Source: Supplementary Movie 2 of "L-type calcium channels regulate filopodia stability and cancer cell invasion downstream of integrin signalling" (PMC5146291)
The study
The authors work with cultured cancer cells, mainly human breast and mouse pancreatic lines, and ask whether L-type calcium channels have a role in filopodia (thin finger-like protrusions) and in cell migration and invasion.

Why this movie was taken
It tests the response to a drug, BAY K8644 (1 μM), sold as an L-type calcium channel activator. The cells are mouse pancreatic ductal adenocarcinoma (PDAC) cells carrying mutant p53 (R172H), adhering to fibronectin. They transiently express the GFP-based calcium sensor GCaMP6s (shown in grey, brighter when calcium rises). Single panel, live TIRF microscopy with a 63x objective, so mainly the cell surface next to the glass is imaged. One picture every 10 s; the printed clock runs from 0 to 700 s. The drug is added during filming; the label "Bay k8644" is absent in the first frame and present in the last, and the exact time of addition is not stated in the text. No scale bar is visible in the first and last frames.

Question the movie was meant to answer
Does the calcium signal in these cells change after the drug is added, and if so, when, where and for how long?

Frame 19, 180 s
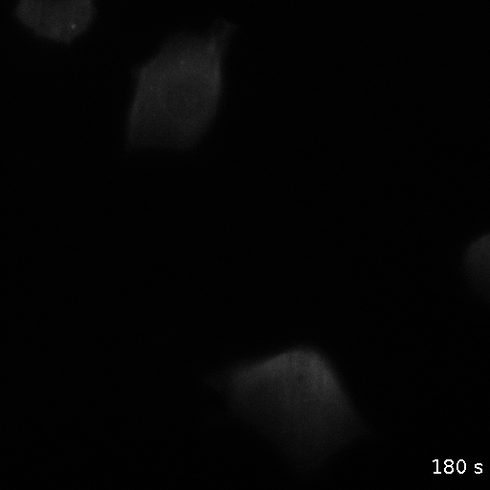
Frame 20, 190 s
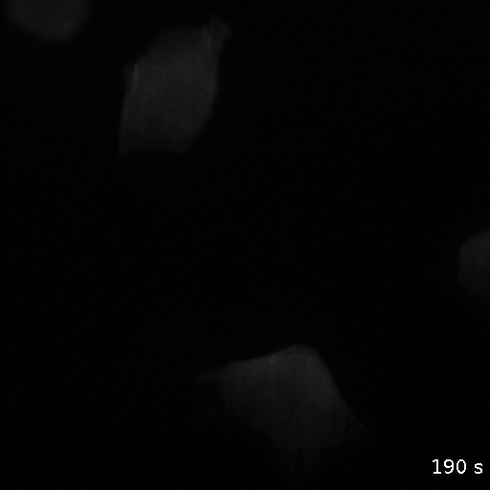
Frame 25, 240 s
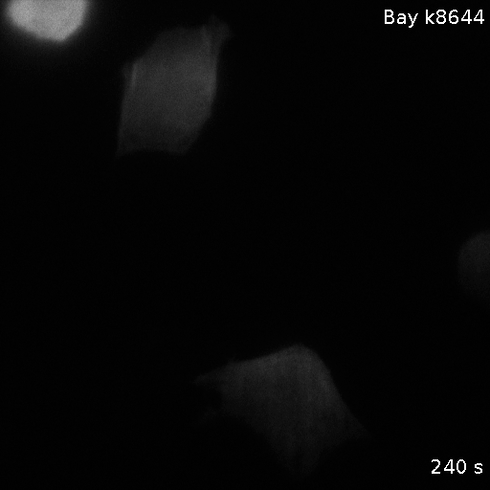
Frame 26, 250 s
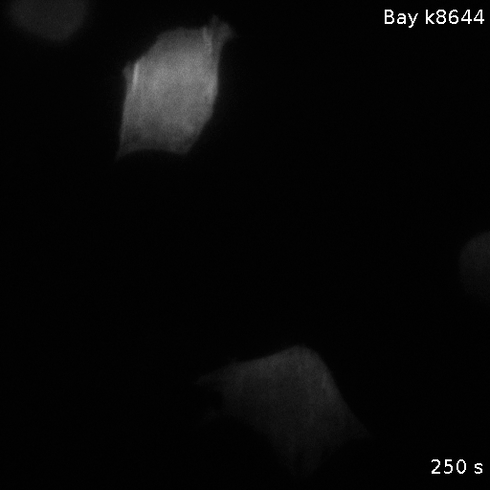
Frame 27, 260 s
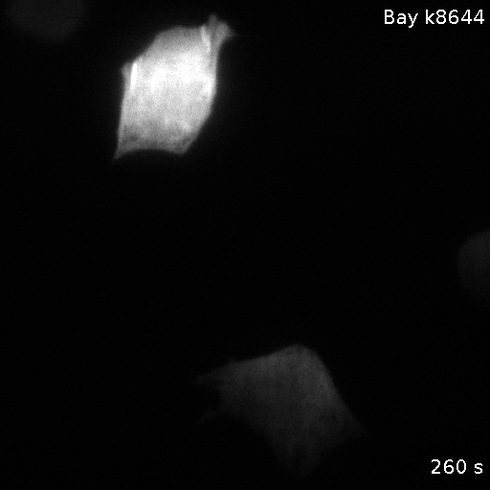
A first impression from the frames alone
One flank of the middle cell acts as a recurring, confined calcium site, weak before the drug and stronger after it. GCaMP6s brightens by about a quarter on this flank at 110-120 s, before the label. The same flank is faintly raised at 340-350 s and nearly doubles at 360 s, while the rest of the cell gains far less. It is gone by 370 s and no cell-wide spike follows, although this cell had a large one at 260 s. The repeat at one place suggests a standing microdomain, such as clustered plasma-membrane channels or ER close to the membrane, whose output the drug may amplify (inference). A confined signal lasting through a 10 s sampling interval is long compared with elementary channel puffs, which suggests repeated local opening or a wave that failed to spread.

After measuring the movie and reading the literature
One cell side repeatedly shows calcium first
In one of three pancreatic cancer cells examined, the same side rose above the rest in calcium three times in about four minutes: weakly before the drug label, early in the whole-cell spike after it, and then as a strong flash that faded before filling the cell.

The tests that would settle the cause cannot be run: no vehicle control, no blocker, no calcium-insensitive marker in this movie, and only one picture every 10 s. What follows is a description of one cell of three examined.

The flank of the middle cell rises above the rest of the cell at 110-120 s (+9, +12%), 240 s (+14.5%) and 350-360 s (+10, +57%), against a scatter of 1.8% in other frames. Artificial 15% bumps were recovered 19 times in 20. The early event is weak, about half or more of its rise was shared by the cell, and a cruder scan did not list it. It is visible in the images and ratio maps.

The first reader missed the 240 s event. Early in the large spike the flank is ahead (1.93-fold against 1.62), then level with the rest (4.34 against 4.41), so it is not simply a region of higher probe gain. This changes the first reader's picture of a confined site apart from the spike: the spike may have begun there. That is not proved. There is no lead at 230 s, the flank is at the 93rd percentile of sites at 240 s, and the leading area is a band reaching inwards.

At 360 s the signal falls smoothly with distance over about a third of the cell. I infer a wave that faded. Exposure was 42 ms, so a 10 s duration is not shown.

Several results go against a single fixed site. An event at 680 s lies at the bottom of the cell. Of ten threshold frames, five peak off the flank, some explained by edge motion or the falling spike. The 1% chance value used events chosen afterwards. The image shifts at frame 20, just before the label. With one event before and two after, drug amplification is unproved.

Of five other movies, one shows a clear local flash: an untreated breast cancer cell in Movie 3, +76%, with the MYO10 channel flat, not repeated. So local flashes need no drug. No other movie showed a repeating site, though three were not inspected event by event.

The paper shows whole-cell images and values at 1 and 10 min only and says 'throughout the cell body'. The nearest work, PMC5702060, already describes immobile release sites that recur and notes that such sites often initiate global signals. What is left is one possible case in a BAY K8644-treated pancreatic cancer cell; whether the source is ER or L-type channels is untested.

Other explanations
1. Contact, focus or movement. For: optical change at frame 20; no inert marker here. Against: no flank event coincides with it, and the flank doubles and recovers within two 10 s steps without outline change. About 5%.

2. Higher probe gain or thicker cytoplasm at the flank. Against: flank fold equals the rest at frames 26 and 28; frame 27 is partly saturated. About 5%.

3. Scattered independent local events that coincided. For: one cell, event at 680 s elsewhere, 5 of 10 threshold frames off the flank. Against: about 1% under uniform placement, for events chosen afterwards. About 20%.

4. ER release site (for example IP3 receptors) near the membrane. For: published sites behave this way. Against: no blocker or ER marker; untested. About 45%.

5. Clustered L-type channels amplified by the drug (first reader). For: amlodipine reduces the BAY K8644 response in MDA cells; L-type sparklets repeat at one site in muscle. Against: active before the label; spread wide; local flash without drug in Movie 3; no blocker in PDAC cells here. About 25%.

Rivals 4 and 5 are both sources for the preferred-site reading and cannot be separated by this movie.

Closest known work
Nearest: PMC5702060 (opened in passages). TIRF of HEK293 cells: calcium puffs start at immobile sites, stronger stimulus makes the same sites fire more, and the introduction says earlier work suggests puffs recur at few sites that often initiate global signals. Same: fixed site and link to global signals. Different: IP3-driven, resolved at puff scale. What is left as new: only that one BAY K8644-treated pancreatic cancer cell shows a similar pattern.

PMC8302619 (opened in passages): KRAP ties IP3 receptors to actin beneath the membrane and decides which respond. Candidate anchor; different stimulus and cells.

PMC4300085 (opened in passages): model of abortive and propagating waves, citing Xenopus oocytes.

PMC3974850 (opened in passages): L-type sparklets often repeat at the same sites in bladder muscle; smaller membrane signals.

PMC4421034 (opened in passages): review of local calcium pulses at the front of migrating cells. PMC7253181 (abstract only): puffs during the rise of global IP3 signals.

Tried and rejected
A two-frame ratio scan was dominated by the frame-20 optical change, edge motion and the falling spike; with it frame 37 (z 9.8) and frame 25 (z 4.5) stood out but frames 12-13 did not reach the top list. The ROI method with a running median was used instead, frames 1-19 and 20-71 apart. The two methods therefore agree on 240 and 360 s; the pre-label event rests on the second method, direct ratio maps and the visible brightening.

Lower cell: threshold events at scattered places; frame 19 is a whole-cell focus/edge pattern and its spike rises broadly from the right and lower parts. Movie 1 dim cells: too noisy. Movie 3 flash: real but not recurring.

Not run: per-event inspection in Movies 4-6; a null that includes every threshold event. Cannot be run: vehicle control, blockers, inert marker, speed, true duration, calcium calibration.

